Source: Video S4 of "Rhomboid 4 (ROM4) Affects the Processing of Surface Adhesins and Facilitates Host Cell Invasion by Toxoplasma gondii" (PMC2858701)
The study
The authors made conditional knockout (cKO) parasites in which the only copy of ROM4, an intramembrane protease, is HA9-tagged and can be switched off with anhydrotetracycline (Atc). They test what ROM4 does in surface adhesin processing, motility and host cell invasion.

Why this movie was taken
It is part of the gliding motility assay, in which cKO clones with and without Atc are compared with the parental merodiploid line. This one shows clone cKO2 after 96 h in Atc. Freshly harvested extracellular tachyzoites are in Ringer's medium on BSA-coated glass at 37°C, with no host cells added. Single panel, transmitted light on a phase-contrast microscope (40×, very low light, intensified CCD camera); no fluorescent marker, so grey levels report no specific protein. 75 frames, about 1 frame per second (1 s between exposures of 50–100 ms), played at 7 fps. No clock or scale bar in the frames; pixel size not given.

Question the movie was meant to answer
How do individual tachyzoites of this clone move, if at all, on the coated glass when ROM4 is suppressed?

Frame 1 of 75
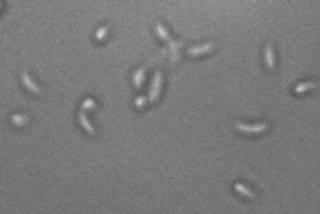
These Toxoplasma tachyzoites are free of any host cell, and each must supply both the grip and the force to move. In tachyzoites generally, micronemes secrete adhesins such as MIC2 at the apical end. Their outer domains bind the substrate, while their tails are thought to couple to actin filaments driven backward by myosin A, which is anchored in the inner membrane complex beneath the plasma membrane. Rearward transport pushes the cell forward, and rhomboid cleavage within the adhesin's membrane-spanning segment releases the bond. On coated glass this normally gives circular gliding, helical gliding and upright twirling.

After 96 h in Atc, ROM4 should be depleted. If shedding fails, adhesins may persist over the surface, so the cells could stick too firmly, or at the wrong places, to glide productively; the motor itself need not be affected.

About a dozen parasites are scattered here, singly or in small groups. Several lie along the glass as slender, gently curved crescents, so the pellicle still holds its normal shape. Others appear short and bright, probably tilted or standing on one end, though a rounded cell seen in phase contrast could look similar. One frame cannot show which are attached, moving or which end is apical.

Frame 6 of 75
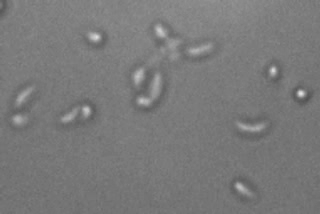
At least one of these ROM4-suppressed parasites is clearly running its motor, but it turns in place. The upper of the two far-side cells rears and swings its free end through roughly 130° in four seconds, clockwise as displayed in each step, while its other end stays within a small fraction of a body length; its middle shifts only because it swings. This fits twirling, which other tachyzoites do upright on the posterior end [PMC3906025]. The lone short, bright cell also changes orientation nearly every second within about a body length. The parasite nearest the edge swings about 90° in one second around the end that points toward the pair, and the touching pair swings around while staying in contact. The lower far-side cell tips up late, from elongated to compact.

Meanwhile the long crescent and several other cells hold still, so drift of the medium is an unlikely cause. Passive wobbling of loosely tethered cells remains possible where turns are irregular, and at one frame per second the true direction of spin is uncertain. Adhesins left uncleaved might keep one end anchored while actomyosin force becomes rotation, but normal twirling looks alike; the still cells could be overattached or simply inactive.

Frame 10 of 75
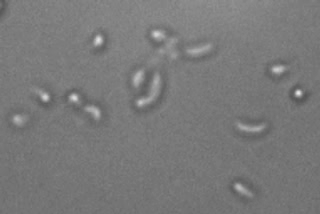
These ROM4-suppressed parasites keep converting motor force into turning rather than sustained travel, and their activity is intermittent. The upper of the two far-side cells turns in one sense only: its free end sweeps some 260° in four seconds, clockwise as displayed, around a nearly fixed end. Passive wobble would go both ways, so this is probably motor-driven twirling. Its companion stays a compact bright spot, probably standing upright.

The parasite nearest the edge lay still for about two seconds, then within a second swung roughly 75–80° toward the pair with one end raised. The end it turned on is the one that held in its earlier swing and stayed at the same spot, so its half-body-length shift is a pivot, not a glide. Stillness can therefore be a pause, not a dead motor. The pair swung through large angles while joined end to end, then opened a small gap. Adhesins left unshed could plausibly have held the two cells together, though a recent division link or an out-of-focus contact remains possible.

The long crescent and the lowest cell stay fixed, and no parasite traces a gliding path.

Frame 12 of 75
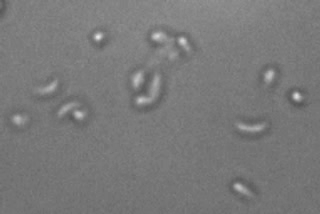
The suppressed parasites still generate force in one-second jerks, and each jerk tips or pivots the cell instead of starting a glide. The parasite nearest the pair swings its raised end through a wide arc and settles flat as a crescent, while its fainter end stays almost in place. That is what a tether at one end would produce, though its polarity cannot be read here.

In the pair, one cell drops from upright to flat within a second. The other holds still, then tips up and shifts about half a body length to lie against its partner's side. This new contact weakens the idea of a fixed division link between their ends; sticky, unshed adhesins remain a guess.

A cell previously flat beside the faint clump also rears up abruptly and shifts toward it, so lying flat need not mean permanent overattachment. The lone cell and the upper far-side cell keep reorienting locally, while the long crescent and lowest cell stay put.

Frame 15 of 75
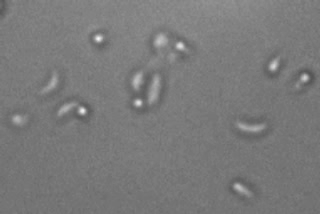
The suppressed parasites keep spending motor force on tipping and pivoting, and the clearest tether yet is in the lower far-side cell. It was upright, then leaned, and its bright, probably raised, end swung through a wide arc within a second while the fainter end stayed almost in place. A body held at one end would do this, and it suggests the cell's earlier stillness was a pause. The upper cell drops to a tilted crescent, stands up and leans again, shifting less than half a body length.

Standing up can also last: a cell in the central group rears off its neighbour's end and stays upright, and the pair's mobile member does likewise. The flat crescent near the pair turns steadily over three seconds with a small forward shift, either a pivot or a brief circular glide that earns little distance.

The long crescent and lowest cell remain fixed. Incomplete release of adhesins at one end would explain the tether, but the movie shows neither adhesins nor polarity, and normal twirling also pivots on one end.

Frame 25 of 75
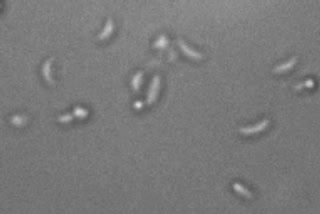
These ROM4-suppressed parasites still do mostly local work, but one now shows that slow forward travel is possible. The crescent near the pair turned gradually for about eight seconds while advancing less than half a body length, as in circular gliding. Within two seconds its curvature then reversed, so it probably rolled over its long axis, a helical-type move. That gain is small for ten seconds, as if grip were released poorly.

Elsewhere the anchor persists through posture changes. The lower far-side cell stood up, then leaned out again, its faint end returning close to the same place. The lone cell toppled flat at last, with one end near its old standing spot, and the cell beside the clump likewise lay down over a few seconds.

The long crescent, earlier read as possibly overattached or inactive, abruptly pivoted by some 20–30° near the end, so it was at least partly pausing. Its former stillness makes drift an unlikely cause. Only the lowest cell, among the clearly outlined isolated parasites, remains motionless. Uncleaved adhesins stay an inference.

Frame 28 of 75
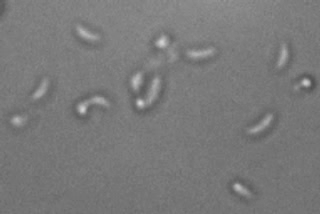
The ROM4-suppressed parasites again turn motor force into pivoting, and the lone cell now gives one of the clearest tethers so far. It swept roughly 90° in two seconds while one end stayed put, then stopped. Its middle moved about two-thirds of a body length, but the anchored end gained no ground. The crescent near the pair reared upright within a second and fell toward the opposite side of its original lower end, so this shift too looks like a flip rather than a glide. The upper far-side cell similarly swung about one end.

The cell beside the clump differs: both its ends moved as it turned about 50° and advanced under half a body length, as in a brief circular glide, so some bonds can evidently be released. The long crescent pivoted again with only a small shift.

The pair rearranged sharply each second while touching, which fits lasting adhesion, though partners cannot be followed with certainty. Slow shedding at one end remains a guess.

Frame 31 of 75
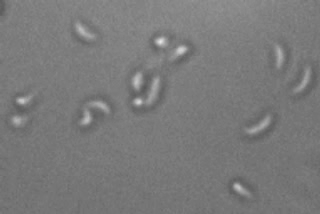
The ROM4-suppressed parasites show both outcomes side by side: force held by one tethered end, and force that carries a cell forward. The upper far-side cell swung some 50–60°, stood up and toppled back, while its lower end stayed at almost the same spot throughout, the steadiest tether yet. Its lower neighbour fell flat from its lean with little net gain.

By contrast, the crescent between the pair and the edge slid along its own curved axis, its trailing end following, for about three-quarters of a body length in three seconds before its leading end brightened, probably lifting. This looks like a short circular glide, so these cells can sometimes break their bonds quickly, perhaps through residual ROM4, another protease or simple detachment.

The cell beside the clump reared and flopped toward it, and its lower end also shifted in the last second, so no lasting anchor held it. One member of the pair kept pivoting beside its partner. The lowest cell and central group stayed put, ruling against drift.

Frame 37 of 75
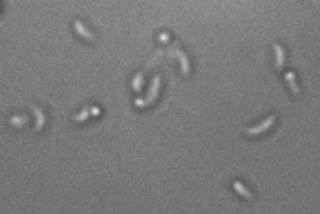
The ROM4-suppressed parasites keep cycling between standing, toppling and pivoting, and one now turns slowly enough to follow. In the central group, which had been still, the small upright cell tips over, and over about four seconds its free end sweeps roughly a quarter turn in one direction before it stands up again on nearly the same spot. A one-way sweep like this points to motor-driven rotation about a held end, not passive wobble.

The cell beside the clump likewise rears up and falls to the other side, its clump-facing end displaced little. The upper far-side cell swings, rises and returns almost to its starting pose. Its lower neighbour jumps and reorients each second without one lasting pivot, so not every cell keeps a single anchor.

The crescent near the edge flips over, then slides along a curve for roughly a third of a body length in three seconds. Some bonds therefore still release. The pair stands side by side briefly, still close together, while the lone and lowest cells rest. Poor adhesin shedding remains an inference.

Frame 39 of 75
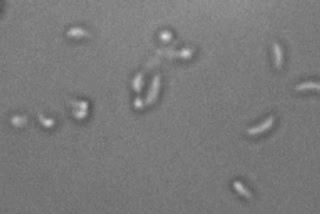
The ROM4-suppressed parasites are still turning motor force into swings about a held end, and several show this together. The lower far-side cell drops from a tilted pose to flat in one second, sweeping its raised end outward while its lower end shifts by less than about a quarter of its length; a tether is therefore plausible, at least briefly. The cell beside the clump swings its free end outward and then rears up, keeping its clump-facing end nearly in place. The lone cell ends its rest by pivoting roughly 40–45° about its fainter end.

The crescent near the edge again differs: it creeps along its curve by perhaps a third of a body length, trailing end following, until its front lifts and brightens. This slide-then-lift sequence has appeared before, so short glides may end when front contact fails. The pair stretches out end to end, then becomes compact side by side, still touching. The long crescent and lowest cell stay fixed. Delayed adhesin release would fit the tethers but remains unobserved.

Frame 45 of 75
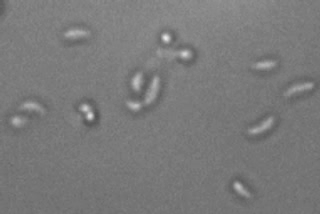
The ROM4-suppressed parasites still start small advances and then lose them by rearing and falling back over one end. The crescent near the edge settled flat and for about three seconds turned gradually with little forward gain. It then reared up and within a second toppled to the other side, lying beside the compact cell at the edge. Its lower end held its place during that fall, but had shifted while the cell was rearing, so the tether looks recent rather than lasting.

The upper far-side cell rested about four seconds, stood up and fell roughly 90° away, again hinging near its former lower end. The same site holding through repeated swings fits slow bond release there, though adhesins remain unseen. In contrast, its lower neighbour moved about a third of a body length in one second with both ends displaced, either a brief glide or a roll.

The small central cell tipped over slowly, the pair kept rearranging in contact, and the lone cell settled flat. The long crescent and lowest cell stayed fixed.

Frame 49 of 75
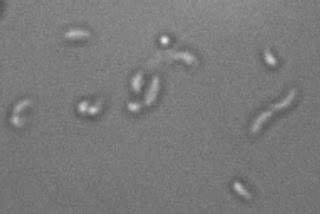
The ROM4-suppressed parasites made several short forward moves, each brief and none yet becoming a sustained path. The lower far-side cell crossed roughly 60% of a body length along a curve within one second, both ends displaced, and stopped with its front against the long crescent. Some grip can thus be released fast, though a brief hop off the glass would look similar. The edge crescent, after about three still seconds, slid along its curve by perhaps half a body length to meet its compact neighbour. Both runs ended at another cell, possibly through adhesion or by chance.

The long crescent then straightened, turned about 20° and reversed its curvature over two seconds, with little forward gain. It probably rolled over its long axis, so its motor works; contact from its neighbour might have triggered it.

Elsewhere, anchored motion persists: the upper far-side cell rears and reorients locally, and one pair member swings out flat and back beside its steadier partner. The lone and lowest cells stay fixed. Slow adhesin shedding remains an inference.

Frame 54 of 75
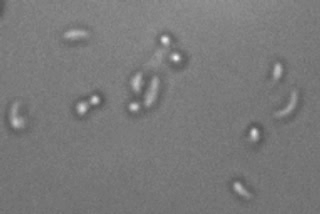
The ROM4-suppressed parasites go back to pivoting, and the contact between the two crescents on the far side does not last. After about four seconds end to end, the long crescent pulled away within a second and reared over its opposite end. It turned there for three seconds, close to where that end had lain, so the contact was not lasting adhesion. The lower far-side cell stayed flat and turned only about 15° around its far end, away from the broken contact.

The upper far-side cell swept its free end through some 220° in five seconds, with one brief pause and always in one direction if it took the shorter path, while its held end stayed within about a sixth of a body length. This ordered sweep favours motor-driven twirling. The held end looked bright, so brightness does not reliably mark the raised end, as earlier notes assumed.

The cell beside the clump lifted its far end and stood upright near the clump. The edge crescent pivoted some 30° about its contact with its neighbour, and the pair ended with both members upright. The lone and lowest cells rested. Some holds therefore persist while others break; slow adhesin shedding remains a guess.

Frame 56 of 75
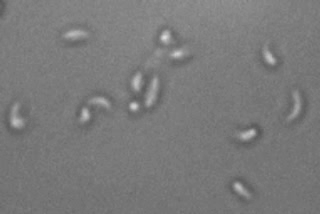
The ROM4-suppressed parasites show three pivots at once, and in each a held end turns motor force into rotation. The long crescent, now tilted, goes from upright to leaning one way, then points almost the opposite way a second later, while its brighter end stays on nearly the same spot. The upper far-side cell throws its faint end through a large arc, then turns about 30° more around an almost fixed bright end. In both, the bright end behaves as the pivot, though fast swings sampled once per second hide the path.

The lower far-side cell, still a flat crescent, is slower and easier to read: it turns about 25° over two seconds in even steps around one steady end, as motor-driven pivoting would. One pair member drops from upright to a flat crescent, its inner end still near its partner, and the cell beside the clump tips outward. No cell makes a clear glide. The lone, lowest and central cells rest. Slow adhesin release at the held ends would fit but remains unseen, as does their polarity.

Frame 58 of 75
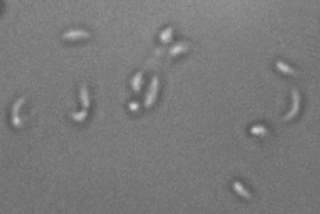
The ROM4-suppressed parasites now show clear motor-driven rotation about a held end in two cells at once. The tilted long crescent sweeps its faint end through roughly 180° in two seconds while its bright end stays almost in place, and the upper far-side cell turns about 150° around a bright end that shifts less than a third of a body length. Assuming the shorter arc between images, both turn clockwise as displayed, the sense the upper cell has kept since it left the flat. Clockwise spin upright on the posterior end is described for other tachyzoites [PMC3906025], but polarity and viewing side are unknown here, so the match is tentative.

One pair member swings its outer end the opposite way, its inner end staying beside its partner, which also reorients. A shared flow would hardly turn cells in opposite senses while the lone, lowest and central cells stay still.

No cell glides away. Twirling itself can be normal; slow adhesin release might explain why it rarely becomes travel, but remains unseen.

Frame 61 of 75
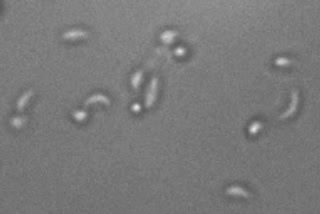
The ROM4-suppressed parasites keep converting force into turns over a held end, and even the lowest cell now joins in. Within the last second it swung about 30° around its fainter end, so its minute-long stillness was not a dead motor, though passive tipping is possible. The tilted long crescent turned about 115°, 140° and 50° in successive seconds, again clockwise as displayed if it took the shorter path, over nearly the same site.

The pair's mobile member swung its free end to a nearly opposite side each second while its inner end stayed put beside the partner. Its bend changed sides with these swings, as toppling over through upright would produce, so this looks like flopping rather than flat spinning. The upper far-side cell paused, then its free end lay almost opposite a second later and some 145° further on the next; steps this large fit continued twirling but leave the sense open at this frame rate.

By contrast, the edge crescent slid roughly a third of a body length away from its neighbour, so that contact did release. The cell beside the clump stood up and stayed up; the lone and central cells rested. Slow adhesin shedding would fit the persistent tethers but remains unseen.

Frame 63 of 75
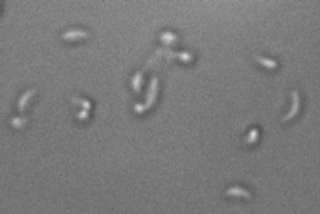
The ROM4-suppressed parasites keep spending force on swings over a held end, and none gains a gliding path. The upper far-side cell's free end turned about 40° in one second and lay on nearly the opposite side the next, while the other end stayed within a small fraction of a body length of one site. So large a step fits toppling through upright or a fast spin, and one image per second cannot separate them. The long crescent stays steeply tilted and turns about 115° and then 55°, in the same sense as before by the shorter path, but its base creeps about a quarter of a body length, so its hold slips or re-forms.

The pair's flat member reared, leaving both cells compact and touching, then one leaned out again, though identities are uncertain. The cell beside the clump ended its upright rest by leaning, its faint end toward the clump.

The small central cell, long upright, begins to tip over and reaches the end of the long cell beside it, so the two look like one curved body; the long cell itself holds its place. The lone and lowest cells rest. Slow adhesin release remains an inference.

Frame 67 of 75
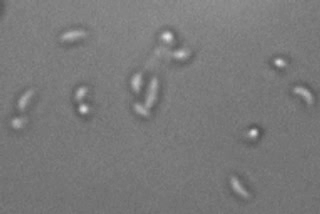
The ROM4-suppressed parasites keep turning motor force into one-second swings about held ends, and no cell travels. The lower far-side cell lay still as a flat crescent for three seconds, then swung about 65–70° as its upper end stayed put. Its bend kept the same side while its outline shortened, so it probably pivoted and lifted rather than flopped over. The lowest cell similarly turned roughly 35–40° about one end in a second, then held still.

The long crescent, still tilted, reorients over a nearly constant site, so the creep noted earlier has stopped for now. The upper far-side cell stays steeply tilted and local. The pair's members lie out, stand side by side and lean again without separating.

The small central cell continues its slow fall, tipping down gradually across the end of its neighbour. Edge and lone cells rest, arguing against flow. Slow adhesin release fits these tethers but remains unseen.

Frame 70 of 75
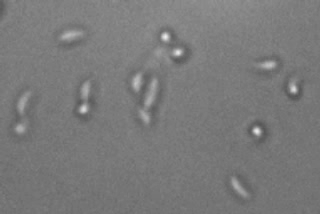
The ROM4-suppressed parasites keep levering themselves over held ends, and the lower far-side cell now shows its tether clearly. It raised its outer end, stood upright within two seconds on the upper end that had held through its earlier swing, then leaned over that site at a new angle. This supports the earlier reading that it pivoted and lifted.

The upper far-side cell dropped from its tilt and swept its faint end roughly 100°, then about 35° back if it took the shorter path, one of its few reversals, while its bright end shifted only about a quarter of a body length. The tilted long crescent tipped out and stood up again. The pair's mobile member swung aside and returned, its inner end still beside its partner.

The small central cell moved differently: both its ends crept past its neighbour's tip as it turned about 25°, either a short, slow glide or settling flat. The lone and lowest cells stayed still, arguing against flow. Slow adhesin release at the held ends remains plausible but unseen.

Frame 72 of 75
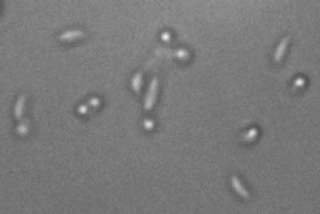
The ROM4-suppressed parasites keep pivoting over held ends, and the upper far-side cell gives another orderly sweep. Its faint end turns about 35° in one second and roughly 80° more in the next, in the same sense if it took the shorter path, as the cell falls flat. Its bright end shifts less than a quarter of a body length.

The pair's mobile member swings its free end from one side to nearly the opposite side, then stands upright, still touching its steady partner. The small central cell rears within two seconds on the end that had crept past its neighbour's tip, so that small advance ends in a new hold. The lower far-side cell stands and leans again near its old site, and the long crescent tips slightly from upright.

Only the edge crescent makes a gradual slide, with both ends moving about a quarter of a body length. The lone and lowest cells stay still, arguing against flow. Grip thus forms readily but yields little travel; slow adhesin release would fit, though it remains unseen.

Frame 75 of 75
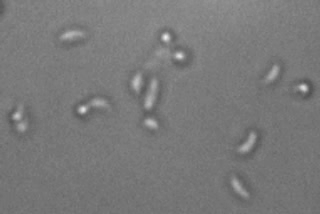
The ROM4-suppressed parasites end the movie still turning motor force into rotation. The upper far-side cell sweeps its free end roughly 100°, 65° and 25° in successive seconds, in one sense if it took the shorter path, while its other end shifts less than a quarter of a body length. That ordered turn favours motor-driven pivoting. The long crescent stays tilted, then falls flat within a second, its upper end still at the old site. One pair member likewise drops into a crescent with its inner end beside its partner.

The edge crescent slides about a quarter of a body length back toward its neighbour and then lifts, again losing its glide. The lone and lowest cells hold position, arguing against flow.

Across about 75 seconds, then, these cells have a working motor and grip, but forward moves are short and rare. Slow adhesin shedding could explain this, though neither adhesins nor polarity were visible, and proving a ROM4 effect needs the untreated and parental controls.

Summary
Tachyzoites generally glide by pulling surface-bound adhesins rearward with actomyosin, then shedding them, partly by rhomboid cleavage. Here, after 96 h in Atc, grip and force remain but rarely combine into travel.

From 1 to 25 s most cells reared, toppled or swung in place. The upper far-side cell turned almost only clockwise as displayed at first, and the edge crescent pivoted on one end for about 10 s before a slow advance of less than half a body length. A short curved slide of about three-quarters of a body length came near 28–31 s, and other brief advances came near 37–39 and 45–49 s. The lower far-side cell slid up to the long crescent near 46 s; four seconds later the long crescent broke that contact, reared and began to turn on one end. From 49 s to the end the upper far-side cell, and from 51 s the long crescent, turned mostly in one sense over sites that moved little. Even the lowest cell, still for a minute, swung near 61 s, and the edge crescent made one last small slide and lift.

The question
Most tachyzoites of this clone move, but mainly by twirling, rearing and pivoting on a held end, with pauses between. Twirling is clearest in the upper far-side cell: from 49 s, 22 of its 24 sizeable one-second turns go the same way around an end that scatters by less than a tenth of a body length; the long crescent does so in 14 of 16. Passive wobble should go both ways. Brief slides occur in frames 28–31, 37–39, 45–49 and 70–75, but I saw no complete circle or sustained gliding path. In the movie of the same clone without Atc, one cell closes a full circle in about 12 s and another travels more than two body lengths along a wavy path in about 9 s, although several others hardly move.

The movie answers the descriptive question: these cells have working motors but poor net travel. At one image per second the true sense of spin can be misread, single large swings cannot be told from flopping, and polarity is invisible. One field per condition cannot show that ROM4 loss is the cause; that needs counts across clones and the parental line, and adhesin retention was not visible. In malaria sporozoites, blocking rhomboid cleavage of the adhesin TRAP gives slow, staccato gliding [PMC3406075], so slow release is a plausible cause.

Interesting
1. The edge crescent several times slid briefly and then lifted one end (frames 28–31, 37–39, 72–75). Forward travel may fail when front contact is lost while the rear still holds. Moderately sure of the sequence, unsure of the cause. Interference reflection or TIRF imaging with an apical marker and labelled MIC2 would test it.

2. Still cells resumed abruptly: the long crescent by frame 25 and again, into lasting rotation, at frame 51; the lowest cell at frame 61. Immobility may be a pause, perhaps from fluctuating calcium or secretion, rather than permanent overattachment. Fairly sure of the pauses; passive tipping could explain single events. Calcium-sensor imaging, with cytochalasin D to block actin, would test this.

3. The pair rearranged repeatedly yet stayed in contact or nearly so. Retained adhesins might make cells stick to each other, but a flexible residual division link or a shared patch of sticky glass would also fit. Low confidence. The untreated clone's movie also holds two cells moving about each other, one of which then glides off. Comparing pair frequency and separation force with and without Atc, with surface MIC2 and a posterior marker, would distinguish these.

